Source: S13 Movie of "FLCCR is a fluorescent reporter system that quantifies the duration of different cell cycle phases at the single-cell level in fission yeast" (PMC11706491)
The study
The authors build a four-marker reporter strain of Schizosaccharomyces pombe to time cell cycle phases in single, unsynchronised cells, and use it to test whether the MAP kinase Sty1 affects the unstressed cell cycle.

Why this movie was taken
It is the solvent control for long Sty1 inhibition. The cells carry sty1-as, an allele that the ATP analog 3-MB-PP1 can inhibit; here they received only DMSO, overnight before imaging and during it. Magenta: mCherry-Pcn1 (nucleus; punctate in S phase) and mCherry-RitC (cell membrane). Cyan: Sid2-GFP (spindle pole body and division site/septum). Green: SynCut3-mTagBFP2 (nuclear in mitosis, cytoplasmic in S and G2). Single panel, Airyscan confocal, maximum projection of a 3 µm stack, minimal medium (EMM), 30°C, every 3 min for 10 h; printed clock is h:min. Scale bar 10 µm.

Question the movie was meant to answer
In sty1-as cells given solvent only, how long do the cell cycle and its phases last, and how do the cells grow, for comparison with inhibitor-treated and wild-type cells?

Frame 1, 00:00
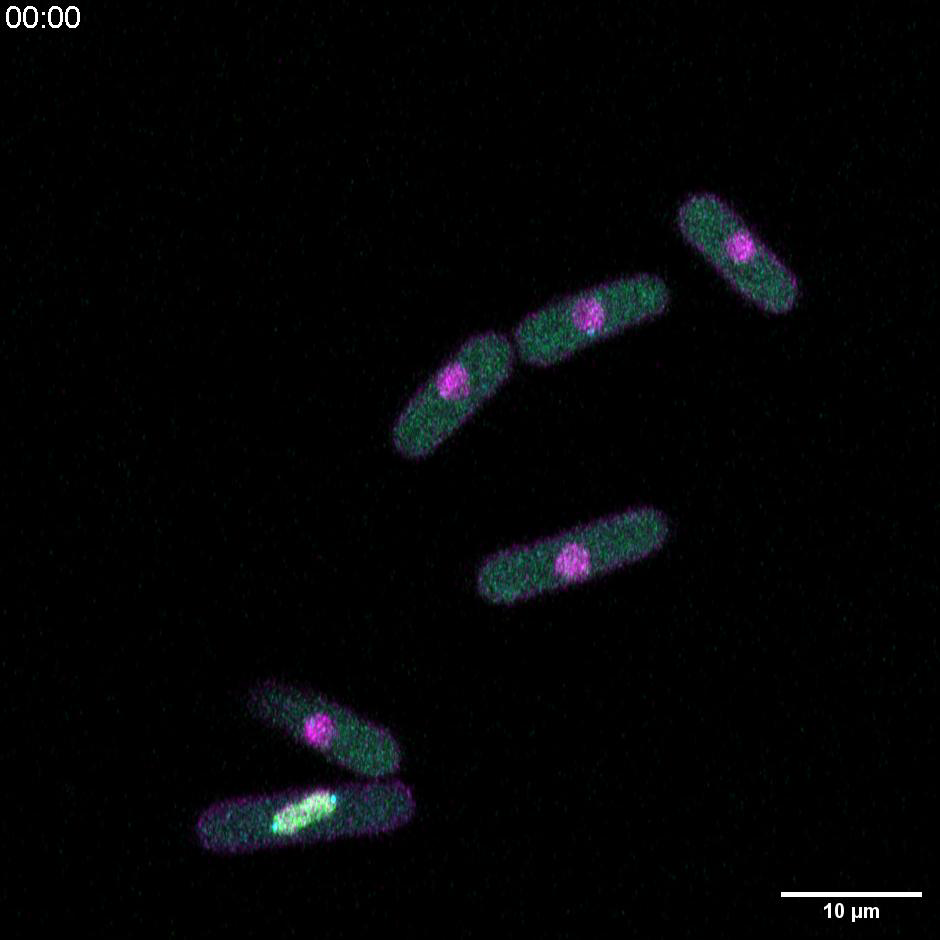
Fission yeast are rods that grow at their tips and divide at the middle, and size control normally holds them in a long G2 until they are long enough for CDK1 to trigger mitosis. Mitosis is closed: spindle pole bodies (SPBs) separate within an intact nuclear envelope, and the stretched nucleus splits in two. A septum then forms, and in fast-growing cells the next S phase usually overlaps with septation. Sty1, the stress MAP kinase, can influence mitotic entry. Here the inhibitable allele receives only solvent, so the movie gives the baseline timing and growth.

The six cells are unsynchronised. The longest, about 15–16 µm, is in mitosis: SynCut3 has moved from cytoplasm into the nucleus, which is drawn into an elongated body with a Sid2-marked SPB at each end, 4–5 µm apart. That suggests early anaphase; no Sid2 is visible yet at the division site. The other five, about 11–14 µm, keep SynCut3 in the cytoplasm and have one round nucleus. Their Pcn1 is fairly diffuse, without clear replication foci, so they are probably in G2, with the isolated 14 µm cell perhaps closest to mitosis. The two cells touching end to end are probably recently separated sisters.

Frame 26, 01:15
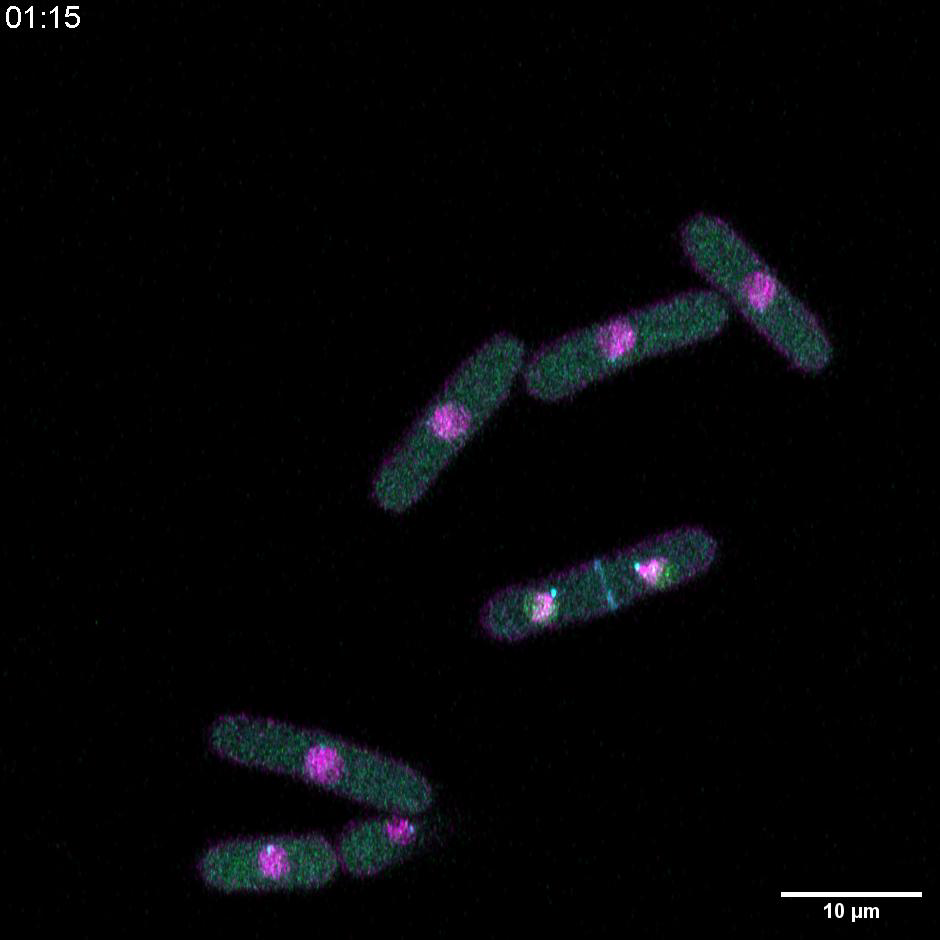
The system ran two divisions while its other cells kept growing in G2. The mother already in anaphase had well-separated nuclei and Sid2 at the medial division site by 00:12, as the septation network would be triggering ring constriction. SynCut3 had largely left the nuclei by 00:24, consistent with falling CDK1 activity. Pcn1 then looked brighter and clumped, suggesting that S phase overlaps septation. Sid2 left the division site by 00:36, leaving membrane across it, and the daughters were parting by 00:51.

The isolated cell, as predicted, went next, but in two steps. Its SynCut3 rose to about 2.5 times the surrounding cytoplasm by 00:15 and stayed there for about half an hour while the cell kept lengthening. It then jumped to about sixfold between 00:42 and 00:51, as if CDK1 activity lingered below its mitotic threshold before switching on. Nuclei were apart at 01:03, and Sid2 marks the division site now. The cell reached about 17 µm, then stopped lengthening. Its SPBs led outward in anaphase but now face the septum, so the nuclei have turned, probably moved by post-anaphase microtubules.

The remaining G2 cells gained about 3–4 µm, and the 16 µm one beside the new daughters is probably nearest mitosis.

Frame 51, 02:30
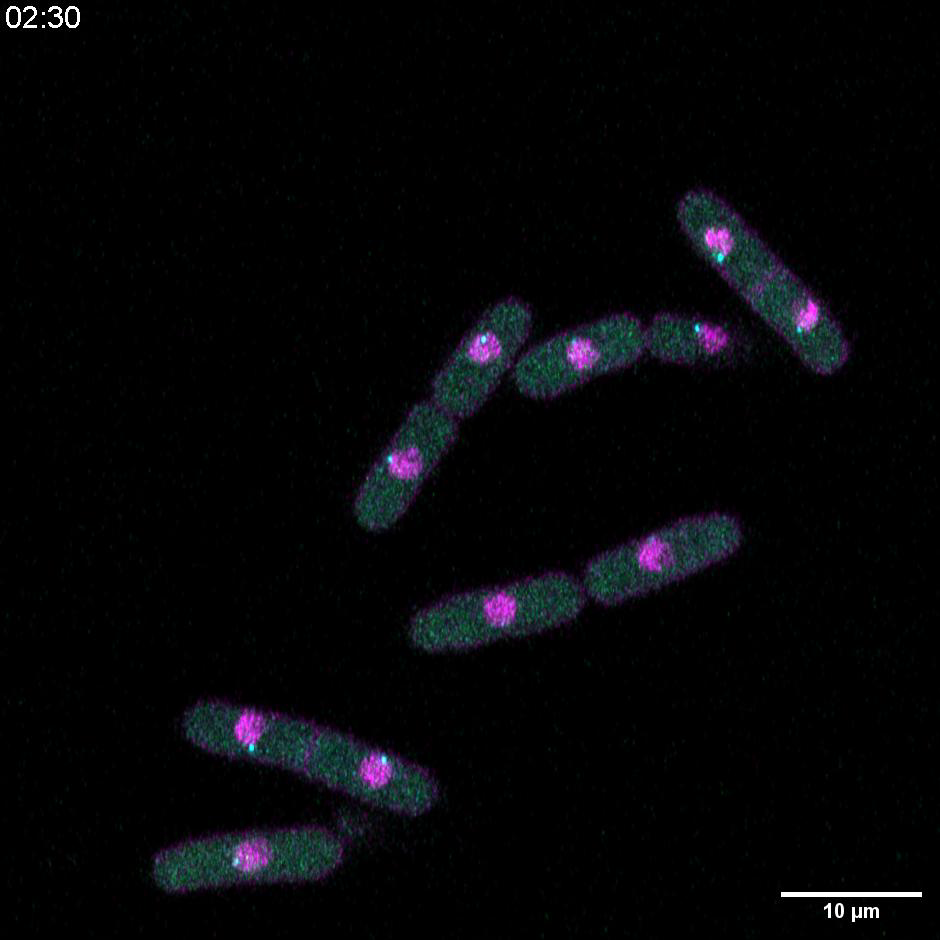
The population passed through a wave of mitoses: the four G2 cells crossed the entry threshold within about 20 minutes of one another. SynCut3 became strongly nuclear in the middle cell of the upper trio by 01:27, in two others by 01:36 and in the last by 01:48. This corrects my prediction, because the 16–17 µm cell was not first; two shorter neighbours preceded it, so length alone did not set the order.

Once strongly committed, each cell followed a similar fast schedule. The first leader had separating nuclei at 01:39 and Sid2 across the division site by 01:48, then membrane there by 02:06 and parted daughters by 02:30. In two cells Sid2 appeared first at the cortical edges, then spanned the site, as expected if the septum grows inward. Pcn1 was compact and clumped in newly divided nuclei, suggesting S phase.

The isolated cell's daughters now have rounder, more even Pcn1 and are about 12–13 µm long, probably in G2. One earlier daughter has tilted out of the imaged stack.

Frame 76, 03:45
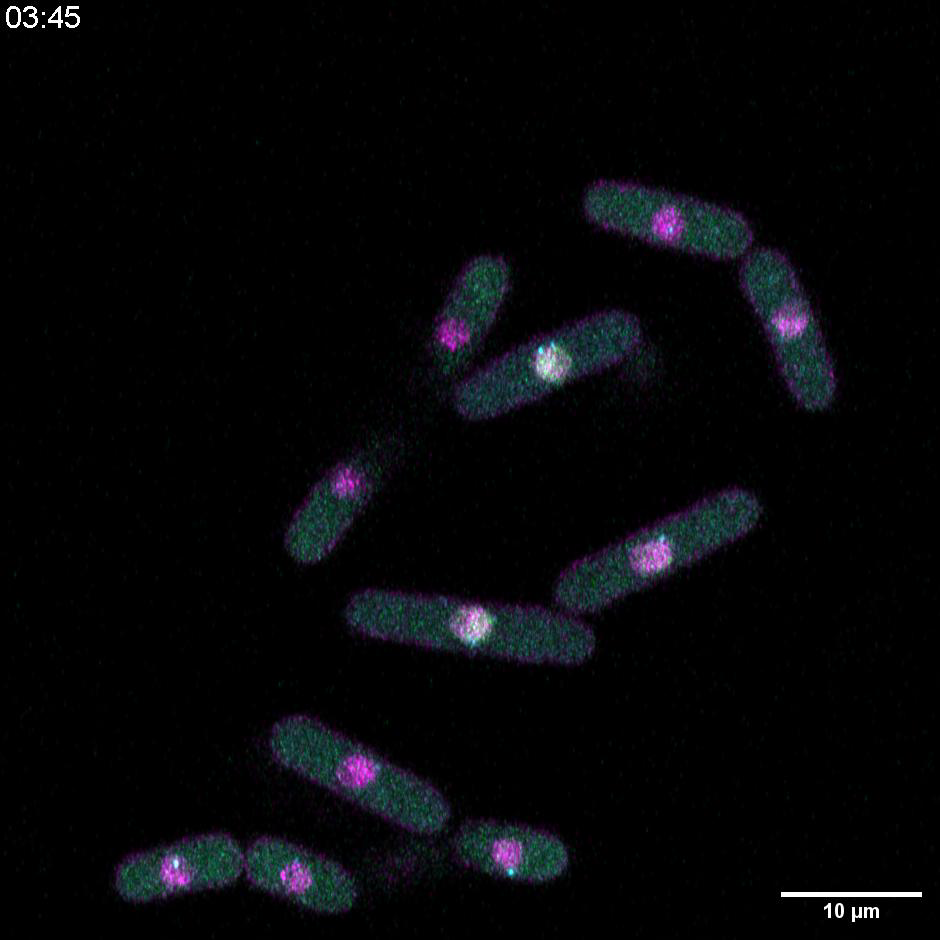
The first direct cycle lengths are now available: two lineages take nearly three hours from one mitosis to the next. The daughter of the first mother concentrated SynCut3 in its nucleus by 02:42 and reached anaphase by 02:54, the stage its mother showed at 00:00. It stopped lengthening at about 15 µm. Sid2 spanned the division site by 03:06 and had left by 03:21, and its daughters parted by 03:45. Their clumped Pcn1 suggests S phase.

The isolated cell's daughters, now about 18 and 16 µm, are entering mitosis nearly together; SynCut3 is more strongly nuclear in the longer one, about 2 h 54 min after this appeared in their mother.

A daughter in the upper group also has nuclear SynCut3 and two closely spaced SPBs, at only about 14 µm. If it descends from the earlier leader, its cycle took roughly 2 h 20 min, so both length and timing vary between cells. The short cell newly back in the imaged stack is probably a newborn whose mother divided out of view.

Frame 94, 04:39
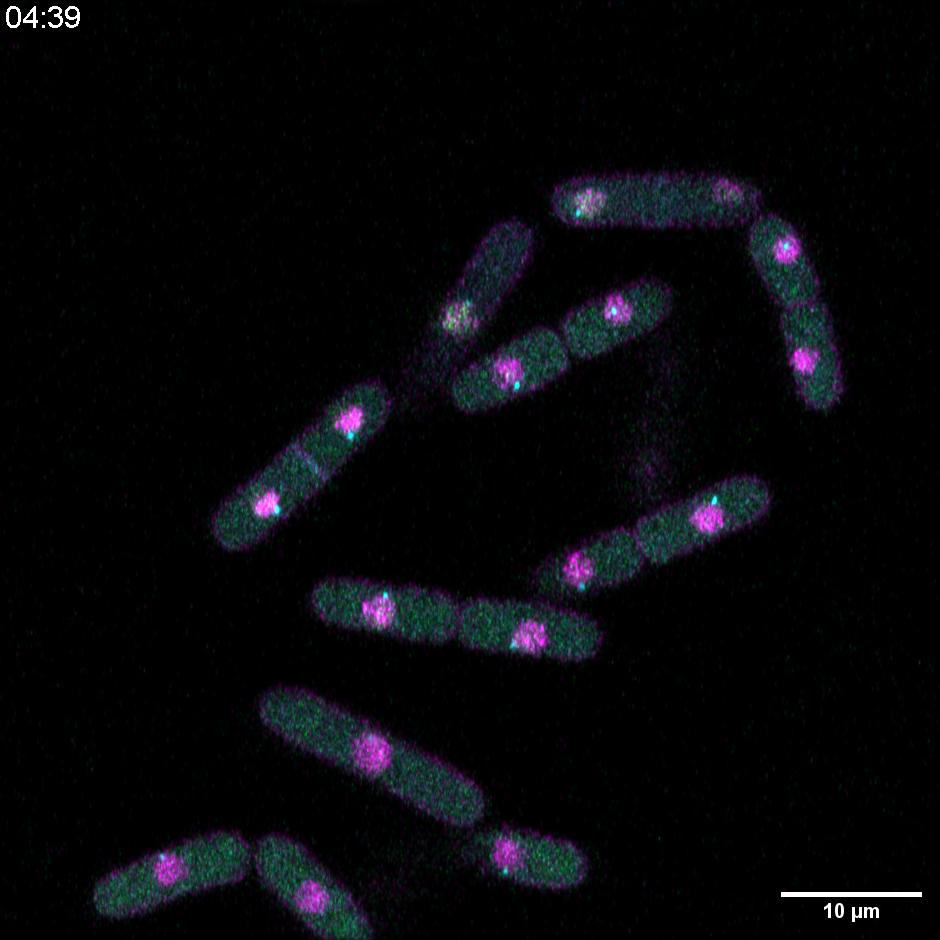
A second, more staggered wave of divisions runs through the group, with G2 exit varying between cells and the steps after it keeping a tight schedule. The upper ~14 µm cell reached early anaphase at 03:54. Sid2 spanned its division site by 04:03, had left by 04:21 with membrane in its place, and daughters were parting by 04:39.

The isolated cell's daughters stayed nearly in step: the longer had wider-spaced nuclei at 04:03, but both carried Sid2 at the division site by 04:12. The upper-right pair, sisters from the 02:00 anaphase, were both about 13 µm when the first entered at 03:51, yet the second strongly concentrated SynCut3 only about 30 minutes later; it now has nuclei near its tips, drawn there by spindle elongation. A left-hand cell that lay flat again entered mitosis at 04:03 and has just lost most of its medial Sid2.

In the new daughters SynCut3 has left the nuclei as Pcn1 became bright and clumped, consistent with S phase around septation. The bottom-left daughters have grown to about 12 µm with more even Pcn1, probably G2. Their ~18 µm neighbour still keeps SynCut3 cytoplasmic, again showing that length alone does not set mitotic entry.

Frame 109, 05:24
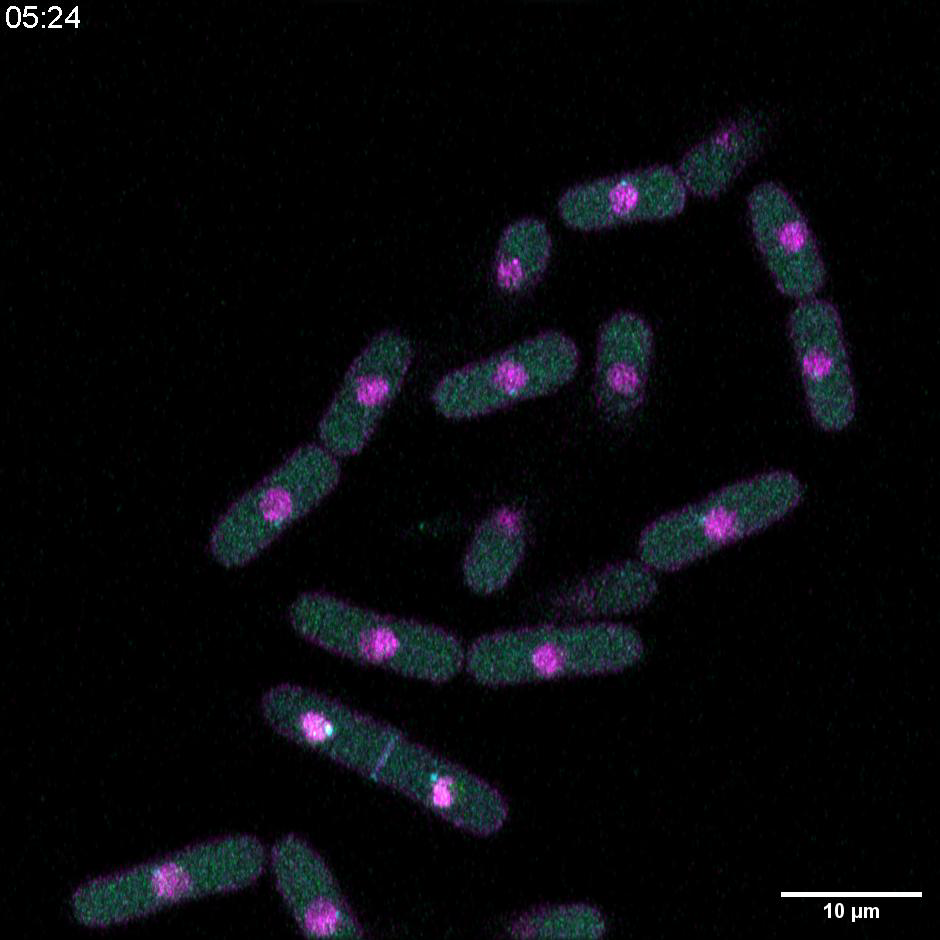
The last old G2 cell has divided, completing the second wave, and nearly all the others are now growing in G2. The longest cell kept elongating through a long G2, to about 18–19 µm, before it concentrated SynCut3 in its nucleus by 04:48, so its growth had not stalled; only its mitotic entry was late. Its nucleus was stretched between two SPBs at 05:00, and Sid2 appeared at the division site by 05:09 and spanned it by 05:12. A late, long cell thus keeps the same schedule of roughly 25–30 minutes, so the delay was before mitotic entry. Born from the anaphase of about 01:51, it took 3 h 12 min between nuclear divisions. Membrane now crosses its middle as Sid2 fades there; SynCut3 is back in the cytoplasm, Pcn1 is bright and compact, and the SPBs again face the septum.

The late-anaphase upper cell carried medial Sid2 by 04:42, and its daughters were parting by 05:18; its tilted neighbour followed minutes later. In daughters born by 04:39, clumped Pcn1 has become rounder and more even within about 45 minutes, suggesting that S phase is short. They have gained about 2 µm. The shortest profiles are tilted cells, not small births.

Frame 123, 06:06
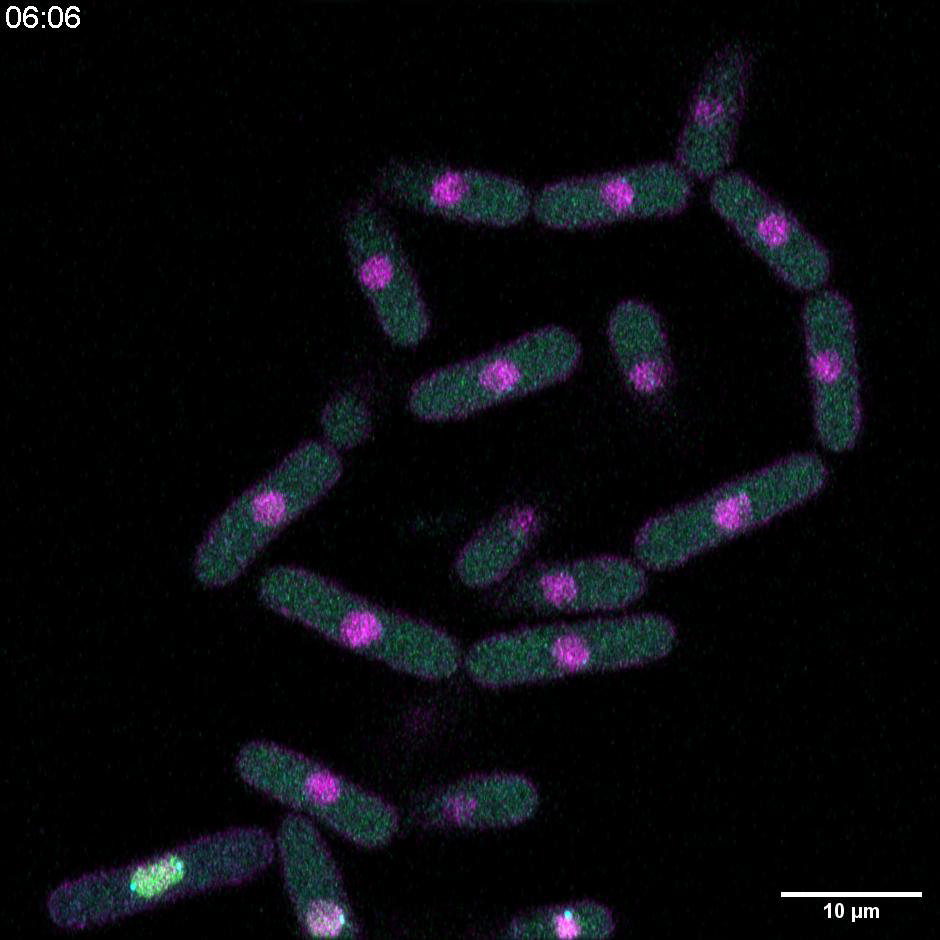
The third wave of mitoses is starting at the lower edge while most other cells lengthen in G2. The bottom-left cell, about 14 µm at 05:24, began concentrating SynCut3 in its nucleus by 05:39–05:45, consistent with rising CDK1 activity. Its SynCut3-filled nucleus is now stretched between two SPBs about 3.5 µm apart, suggesting early anaphase at roughly 16 µm. If it descends from the cell in anaphase at 02:54, its cycle took about 3 h 10 min. The touching cell, probably its sister, is just accumulating nuclear SynCut3. The bottom-edge cell has already passed its SynCut3 peak.

In the septated cell, medial Sid2 was gone by 05:30, membrane stayed until 05:39, and the daughters had parted by 05:45. One then tilted out of the imaged stack. The single-nucleus cell beside them came into the stack separately.

The longest G2 cells gained about 2–2.5 µm, reaching 15 µm with even Pcn1 and cytoplasmic SynCut3, so they are probably next.

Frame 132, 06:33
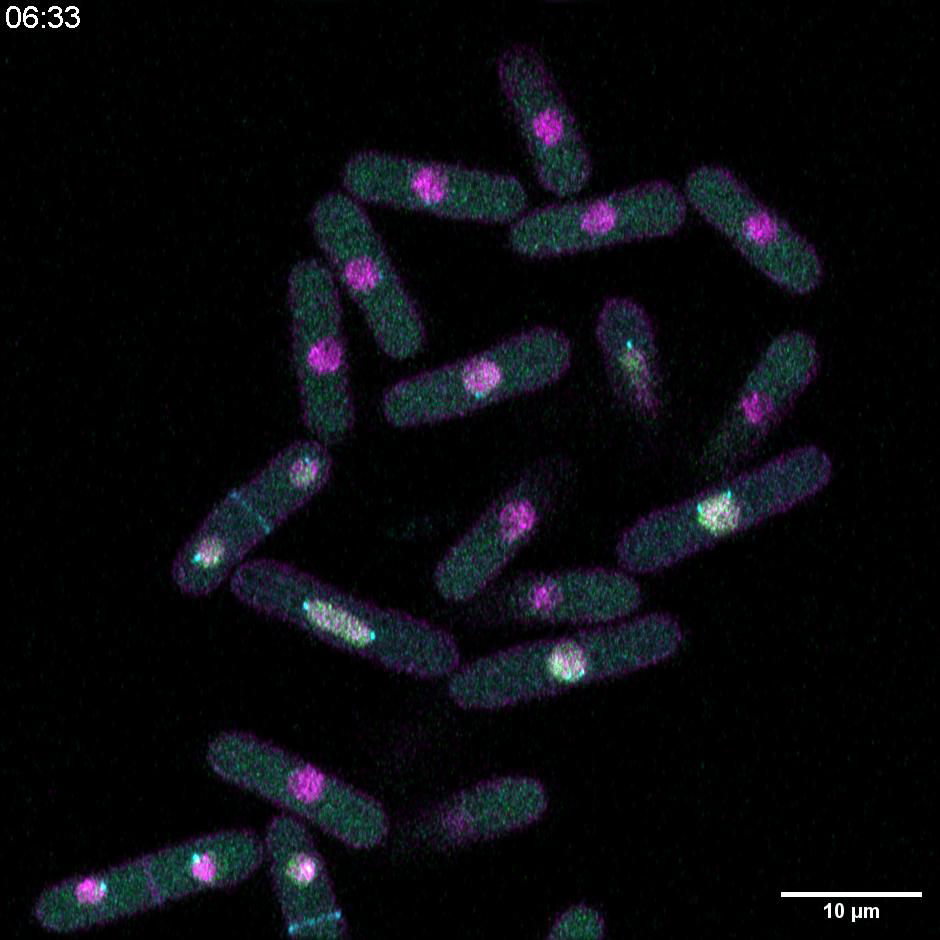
The third wave has spread from the lower edge through most of the long G2 cells, as CDK1 activity apparently crosses its threshold in cell after cell. The bottom-left cell separated its nuclei by 06:12, and Sid2 spanned its division site by 06:18. Membrane now lies there without Sid2, and bright, compact Pcn1 suggests S phase. Its probable sister runs about 15 minutes behind, with Sid2 now across its middle.

My prediction that the 15 µm cells were next was only partly right. A roughly 13–14 µm cell on the left preceded them, concentrating SynCut3 from 06:12, separating its nuclei by 06:30 and now carrying Sid2 strongest at the cortical edges. The 15 µm trio followed at 16–17 µm: one is in early anaphase, SPBs about 5 µm apart, another has barely separated SPBs, and the third has nuclear SynCut3. The central 14 µm cell is just starting to accumulate it.

A tilted cell also entered anaphase, so its short profile hides its true length. The upper cells, about 12–13 µm, remain in G2.

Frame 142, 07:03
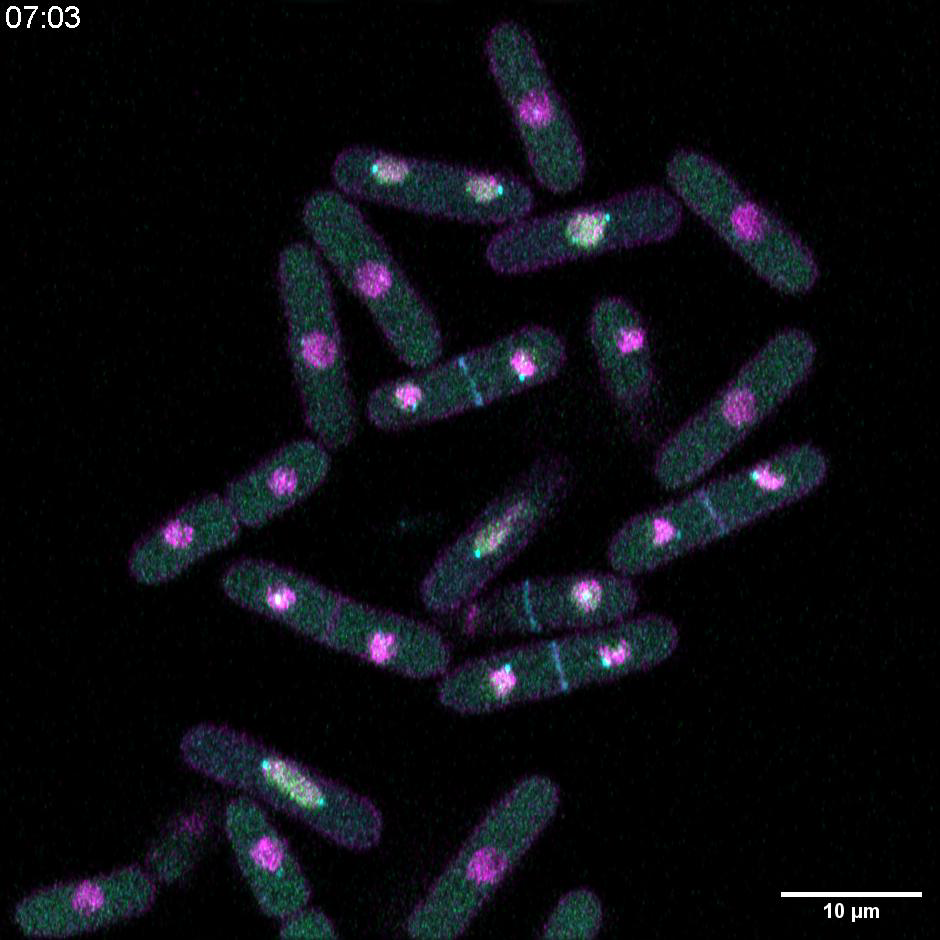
The third wave is moving into cytokinesis in its leaders while CDK1 activity probably rises in later cells, so the colony now spans G2 to newborn daughters. The left cell with Sid2 at its cortical edges at 06:33 had a spanning Sid2 band by 06:39 and parted daughters by 07:03. The early-anaphase cell had well-separated nuclei by 06:39 and Sid2 at mid-cell by 06:42; membrane remains there now, with no Sid2. Its two long neighbours and the central cell follow minutes apart, still carrying medial Sid2. In these septating cells SynCut3 leaves the nuclei as Pcn1 becomes bright and clumped, again suggesting S phase.

New entrants include an upper cell that concentrated SynCut3 from 06:48 and has separated nuclei at about 14 µm. Its neighbour has nuclear SynCut3, and the lower cell, near 16 µm, is in early anaphase. Two upper-left cells of about 14 µm remain in G2, again showing that length alone does not set entry. Two formerly tilted cells now lie flat and are also in G2, so their apparent lengthening is not growth.

